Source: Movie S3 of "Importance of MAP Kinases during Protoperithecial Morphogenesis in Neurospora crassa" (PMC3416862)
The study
The authors compare gene-deletion mutants of all nine MAP kinases of N. crassa, which belong to three signalling cascades. They follow development of the female fruitbody and also test vegetative hyphal fusion, in which hyphae of one colony can join to each other.

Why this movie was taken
It is one of a set examining hyphae in mature colonies of mutants of the osmoregulatory (OS) cascade. This one shows the Δos-2 strain FGSC17933, which lacks the last kinase of that cascade. No salt or fungicide treatment is mentioned for it. It is a single-panel greyscale transmitted-light view, apparently differential interference contrast (DIC), with no fluorescent marker; grey levels reflect optical contrast of cell walls and contents, not a specific molecule. The file has 61 frames, about 30 of them distinct. Frame interval, total duration and scale are not given, and no clock or scale bar is seen in the frames checked.

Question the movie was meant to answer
Are hyphae of this mutant able to fuse with one another or not, and what do the hyphae and their contents do over time?

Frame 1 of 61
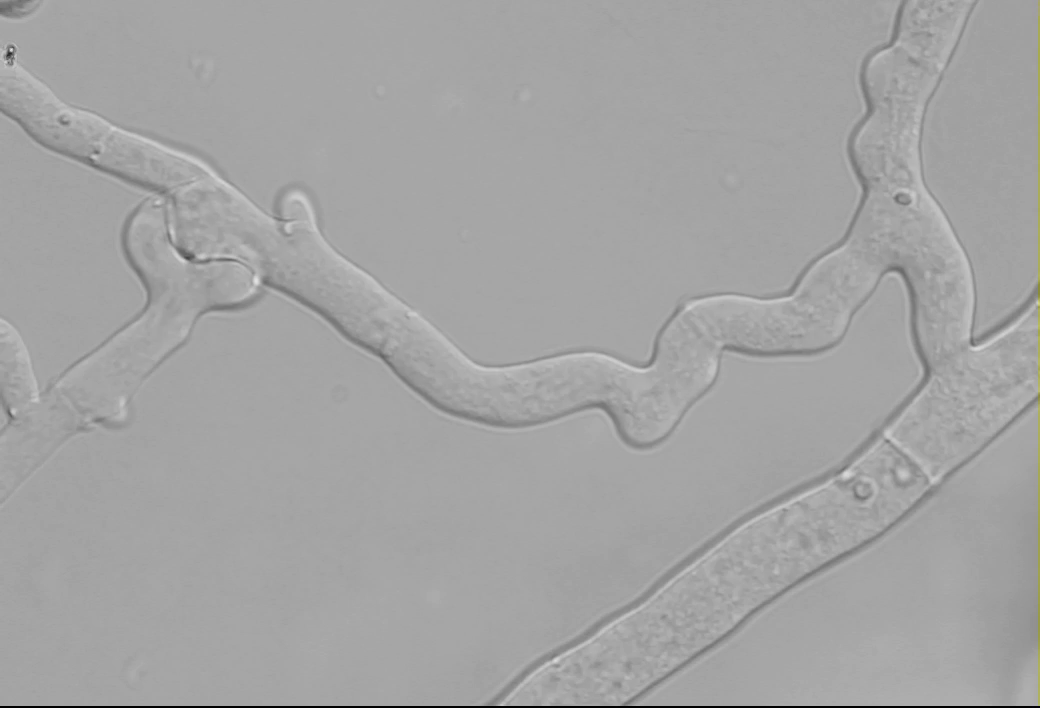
These hyphae belong to a mature *Neurospora* colony, where walled, turgid tubes are divided by septa. A septum usually keeps a central pore, so cytoplasm and organelles can flow between compartments in bulk, driven by pressure differences. Hyphae in older regions normally send out short branches that home toward each other, touch, dissolve the walls between them and merge their cytoplasm, making the colony a shared network. In other work this needs the MAK-1 and MAK-2 MAP kinase pathways, whereas *os-2*, the gene for the Hog1-like kinase missing here, is not listed among the genes required for fusion (PMC4204872). The movie asks whether fusion works without it, and moving contents crossing a junction would be the strongest evidence.

At the start the hyphae look intact and turgid, with smooth walls and granular cytoplasm. A septum crosses the broad hypha, with round bodies beside it. Just beyond it, a connecting arm opens into this hypha with no visible cross-wall. A winding hypha leads from the arm to the other side of the network, and a pair of faint lines crosses it at a sharp bend, either a septum or a rim left by an earlier join. There a forked hypha presses two lobes against its neighbour, and a wall line still marks the contact. A short peg projects nearby. One still frame cannot separate completed fusion from ordinary branching, or show whether the forked contact is open.

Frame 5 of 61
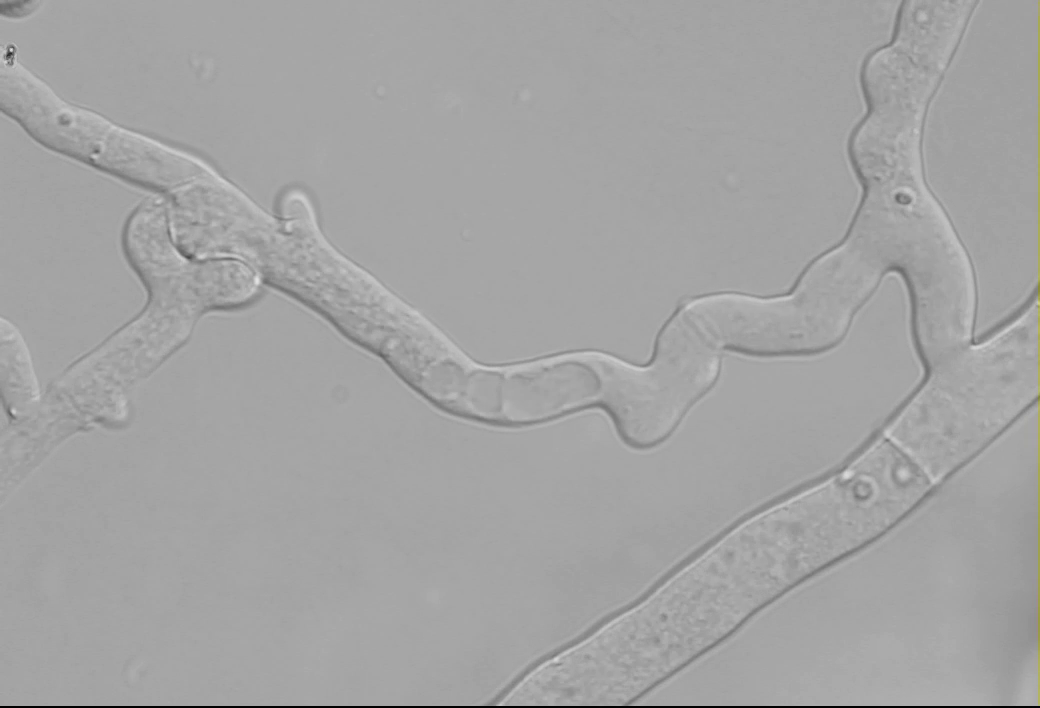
The forked hypha and its neighbour now appear to share cytoplasm, which would mean that hyphae lacking OS-2 can complete fusion. First, large smooth compartments, probably vacuoles, occupied the fork and one of its lobes, with granular cytoplasm behind them. By now granular cytoplasm fills the fork and the adjoining stretch of the neighbour, while a train of wide vacuoles lies farther along the winding hypha, ahead of the granules. The hypha beyond the septum near the contact changes little, so the forked hypha is the likelier source.

Pressure-driven bulk flow through a fusion pore, toward the broad hypha, best explains this order, with vacuoles squeezing through and rounding out again. The remaining wall line suggests that only part of the contact has opened. The crossing itself was not caught, so local vacuole swelling remains possible. The round bodies beside the broad hypha's septum stay put, showing that not all organelles are carried along.

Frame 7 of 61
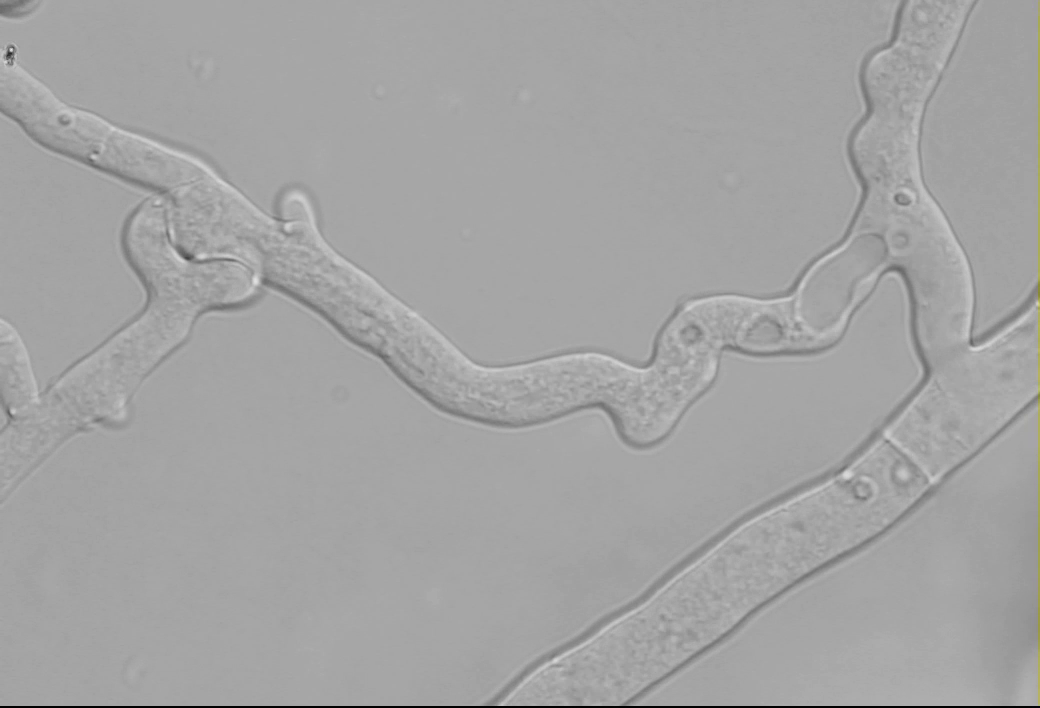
The hyphae keep moving their contents in bulk toward the broad hypha. The granular cytoplasm that trailed the vacuoles has now filled the bends of the winding hypha, and large vacuoles have reached the junction with the connecting arm, the leading one about six tube widths farther along than at frame 5. This advance of both along the tube argues against the local swelling I left open.

The stream crossed the bend where a pair of faint cross-lines stood, and coarse granules now hide those lines. If they mark a septum, its pore let the contents through quickly; if they mark a rim left by an earlier join, the tube was simply open there. Tube-filling vacuoles passing in so short a time favour a wide opening or very deformable vacuoles.

One large vacuole is stretched and indented where the tube meets the arm, as expected of a soft, membrane-bound compartment carried by flow, although individual vacuoles cannot be matched between frames. The dark round body at the junction and those beside the septum hold their places, so they are probably anchored or outside the main stream.

The forked hypha still holds granular cytoplasm, consistent with continued supply through an open contact, but its wall line persists and no organelle is seen crossing. Without OS-2, the network evidently still sustains directed flow, probably down a pressure gradient.

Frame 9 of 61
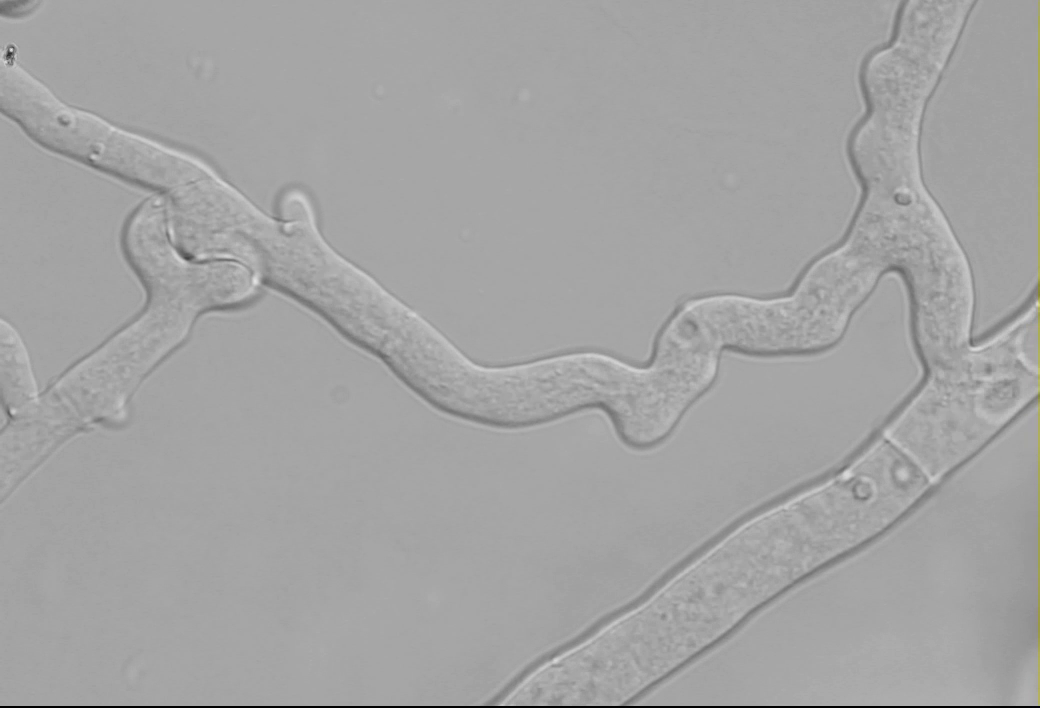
The flowing contents have now passed through the connecting arm into the broad hypha, so the winding hypha, arm and broad hypha share one open lumen. Granular cytoplasm has replaced the large vacuoles at the end of the winding hypha and fills the once smooth arm. Large vacuoles now lie in the broad hypha past the arm's mouth, on the side away from the septum. They are probably the same train, though the passage itself fell between frames.

Granules thin out toward the septum, and the round bodies behind it stay put. The main stream therefore seems to turn away from this septum, either because its pore is plugged or because pressure falls in the other direction. The dark body at the junction also holds its place against the stream, which supports anchoring.

A round body, probably a small vacuole that came with the train, now rests at the bend against the upstream side of the cross-lines, one of which shows again. Since it was absent before the pulse, it was more likely caught on a wall ridge or septum than tethered there from the start.

This open route could come from fusion or from branching. The forked contact keeps its wall line and shows no crossing, so the fusion evidence there remains indirect.

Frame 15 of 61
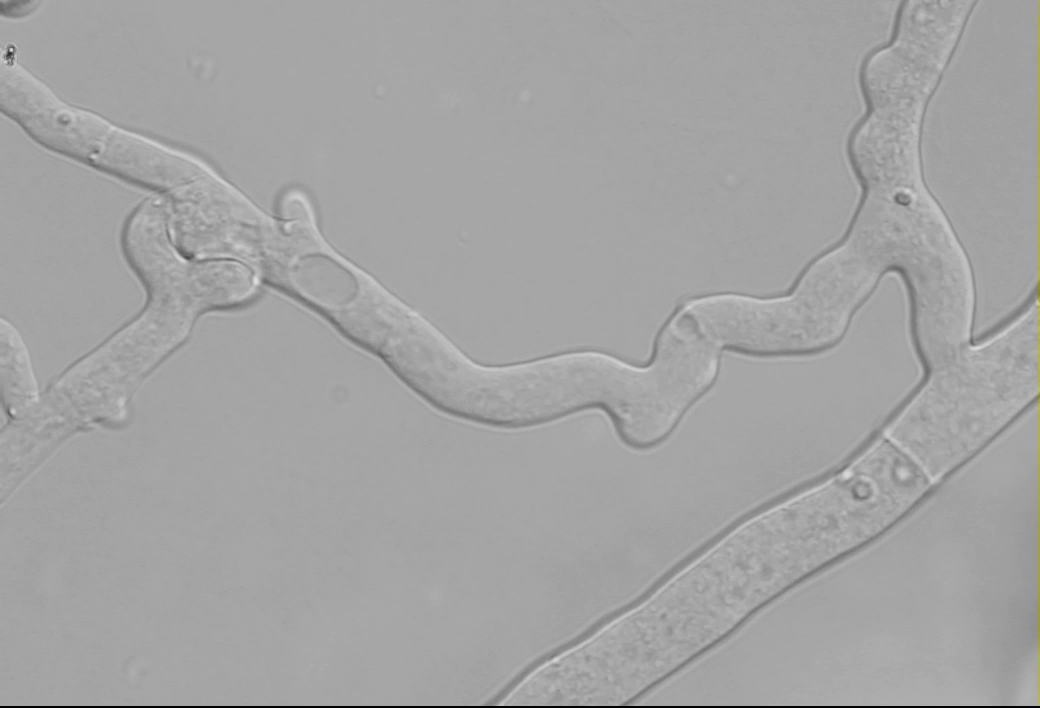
The forked hypha appears to deliver a second pulse of vacuole and granular cytoplasm into its neighbour, which strengthens the case that this Δ*os-2* contact is open. The fork and its stalk first lose their granules and turn smooth, with a faint oval outline in one lobe. A large vacuole then lies in the neighbour just past the contact, while coarse granular cytoplasm refills the fork and the space behind the vacuole. This repeats the order of the first pulse, and the neighbour's compartment beyond the nearby septum again changes little, so local swelling is a weaker explanation. The pore and the crossing itself remain unseen.

The vacuole is far wider than any visible gap in the wall line, so it probably deformed through a pore or re-formed from smaller pieces beyond it.

Downstream, the broad hypha has carried the earlier vacuoles out of view, and the winding hypha now holds smoother contents. Flow evidently continues, bringing vacuole-rich and granule-rich stretches in turn.

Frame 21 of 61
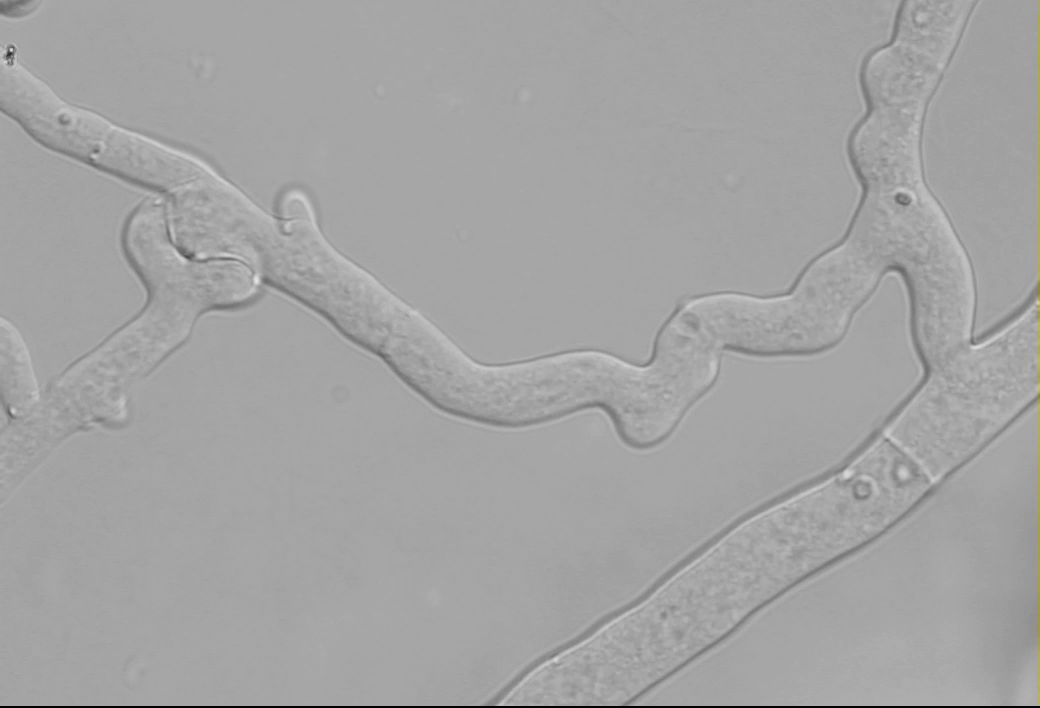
The hyphae carry the second pulse through the same route as the first, so this directed bulk flow repeats without OS-2. The large vacuole beyond the forked contact is soon gone. A cluster of one large and several smaller vacuoles then appears where the winding hypha meets the arm, with coarse granular cytoplasm packed behind it. Next the vacuoles leave, and granules fill the junction, arm and broad hypha. The cluster may include the earlier vacuole, perhaps broken up, but the link is not seen.

Granules at first reach the broad hypha mainly away from its septum, then spread closer to it, probably by mixing in a slower side region. Behind the septum, the coarse dark inclusions give way to finer contents while the round bodies stay put, so that compartment is not static, though exchange through the pore is not shown.

By now finer cytoplasm fills the whole route, and the forked contact still shows its wall line and no visible pore.

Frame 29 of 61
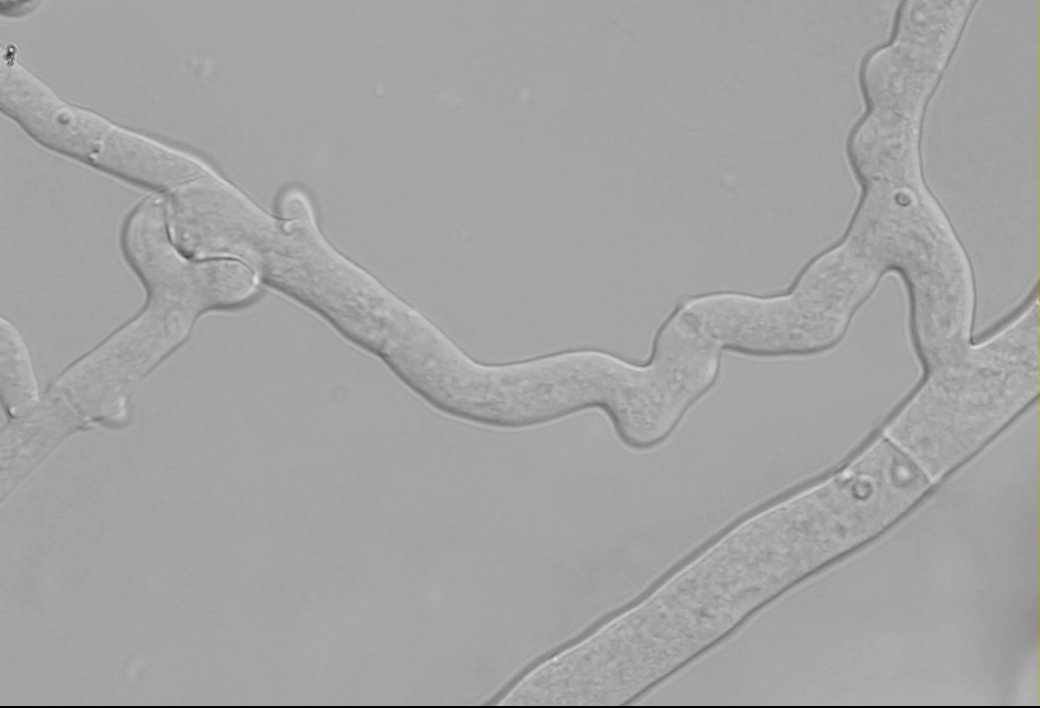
The connected hyphae stay filled with granular cytoplasm, and no third pulse of large vacuoles appears in the fork, winding hypha or arm. The granules rearrange from frame to frame, with lengthwise streaks in the winding hypha, so the contents are still moving. Flow probably continues with a more uniform supply, but without large vacuoles to follow, its direction cannot be read here. Bulk flow and local stirring therefore look much alike.

The bodies at the junction and behind the broad hypha's septum still hold their places, again suggesting anchoring. The round body at the bend also stays, resting against the cross-lines, but its outline has become fainter, as if this caught vacuole were shrinking or slowly shifting in depth. Behind the broad hypha's septum the inclusions turn coarser and then finer again, so that compartment has motion of its own; this does not show exchange through the pore.

The forked lobes and the nearby peg have not grown visibly, and the wall line is unchanged. If the contact is open, it probably opened before filming began, and this interval adds no direct evidence of a pore.

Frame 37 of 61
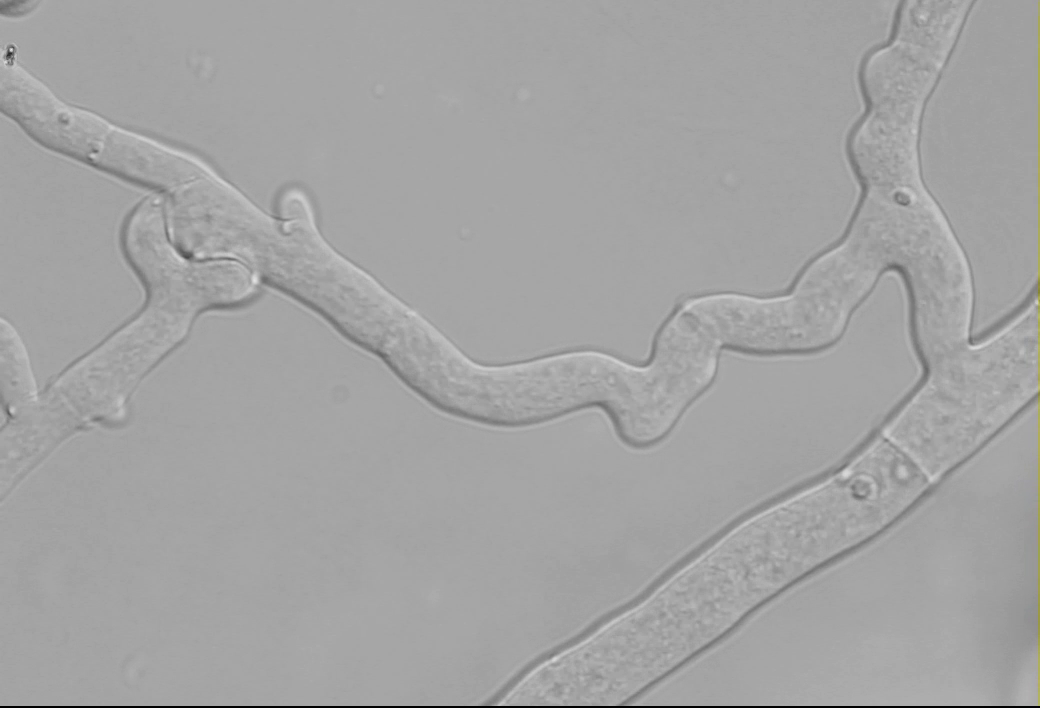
The connected hyphae remain in the uniform phase: cytoplasm keeps moving, but no new train of large vacuoles enters the fork, winding hypha or arm. The granule pattern is different each time. Near the arm, the winding hypha turns briefly smoother and then granular again, so its contents are being exchanged or stirred. No granule can be followed from one moment to the next, so continued flow toward the broad hypha is likely only by extension from the two earlier pulses.

Behind the broad hypha's septum, scattered coarse inclusions again give way to finer contents, while the round bodies there stay put. This repeats that compartment's own motion and still does not show traffic through the septal pore.

The walls stay smooth and the hyphae keep their width, so they appear intact and turgid without OS-2. The fork's wall line is unchanged, so the case for an open contact still rests on the earlier vacuole pulses.

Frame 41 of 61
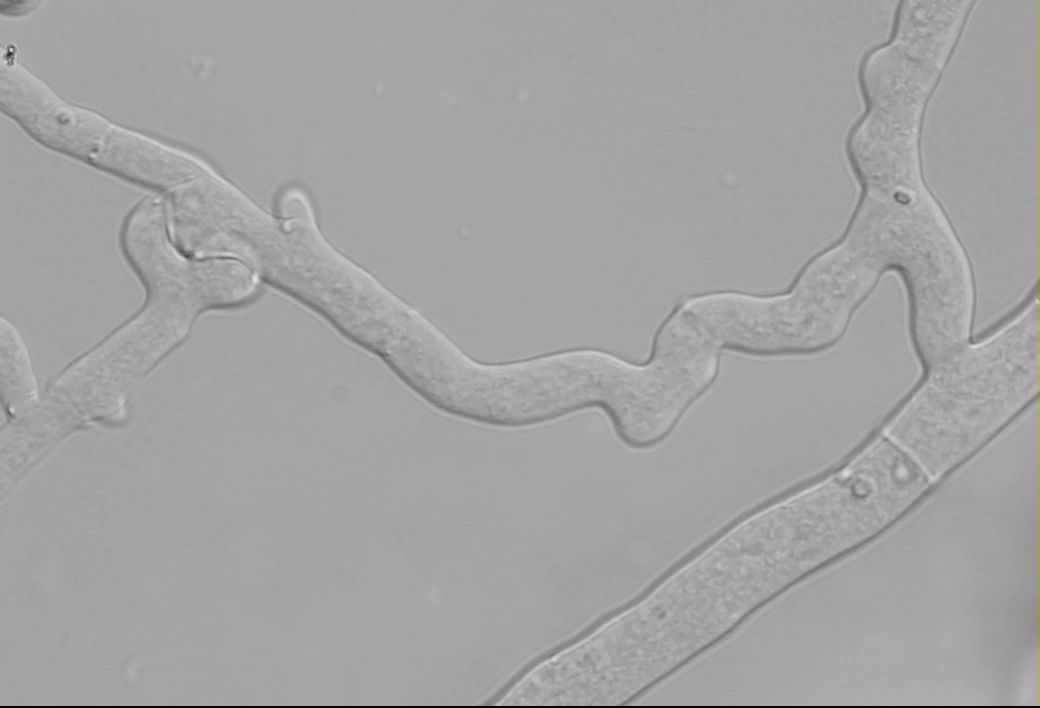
The connected hyphae stay in the uniform phase, their cytoplasm still moving but with no third train of large vacuoles. The granules form a new pattern each time in the winding hypha, arm and broad hypha. A faint oval outline, possibly a small vacuole, shows briefly in the broad hypha past the arm's mouth and is then gone. It fits contents passing away from the septum, but it was not seen arriving or leaving, so it cannot establish direction.

The round body caught at the bend has lost most of its outline, and only a dark cap remains at the upper end of the cross-lines. It is probably shrinking or slipping away, although a slight focus change at the same time may exaggerate this.

Behind the broad hypha's septum, the granules also rearrange while the round bodies keep their places, as does the body at the junction. Organelles held this steadily amid moving cytoplasm are probably tethered to the cortex or cytoskeleton, though nothing here shows the attachment.

The fork's lobes and wall line are unchanged and the peg has not grown. The contact is therefore not visibly remodelling, and this interval neither strengthens nor weakens the case that it is open.

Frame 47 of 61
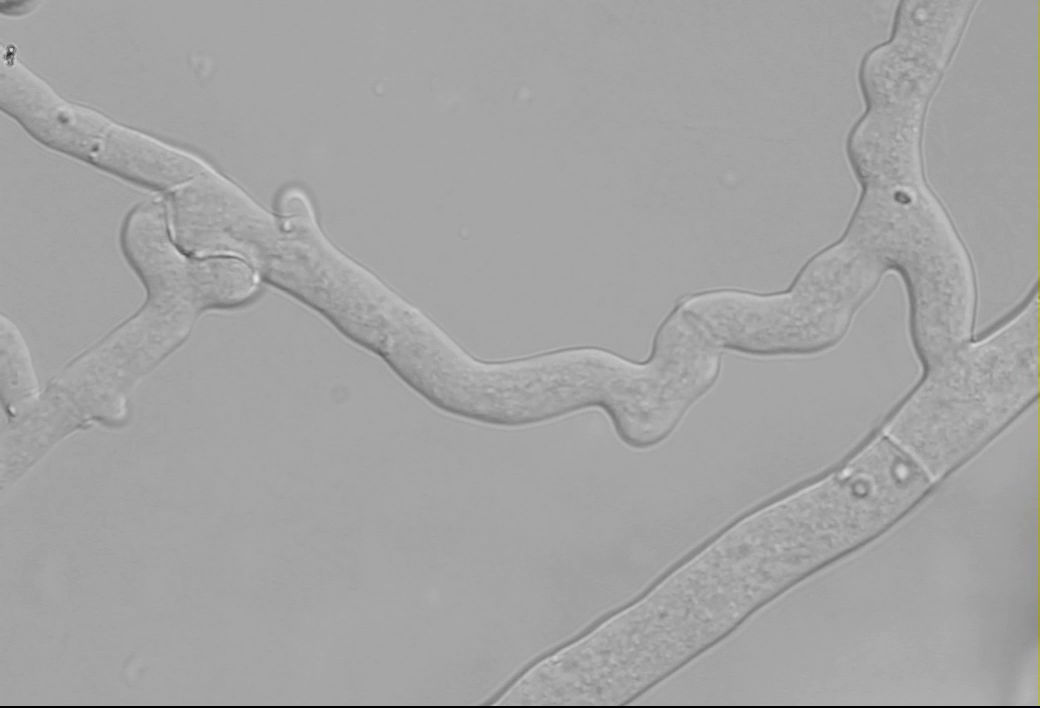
The connected hyphae stay in the uniform phase: their cytoplasm keeps rearranging, but no third train of large vacuoles enters the fork, winding hypha or arm. Lengthwise streaks now mark the neighbour just past the forked contact and parts of the winding hypha. They fit material drawn along the tube, by bulk flow or by transport along the cytoskeleton, but do not give its direction.

The bend has cleared: the round body caught there is gone and the paired cross-lines are visible again where they stood at the start. They are therefore a lasting structure of the hypha, a septum with an open pore or the rim of an earlier join, and both vacuole trains passed through it.

A few coarse dark inclusions show briefly in the broad hypha on both sides of its septum, then give way to finer contents. Both compartments are therefore moving, though nothing is seen crossing the septal pore. The knobbly branch beyond the junction body opens into the arm, but a faint cross-wall spans it past its outermost bulge, with a round body, probably a vacuole, held beyond since the start. Anything this branch feeds to the junction must come from its short near part or through that wall.

The fork's wall line and the peg are unchanged, leaving the indirect evidence for fusion where it was.

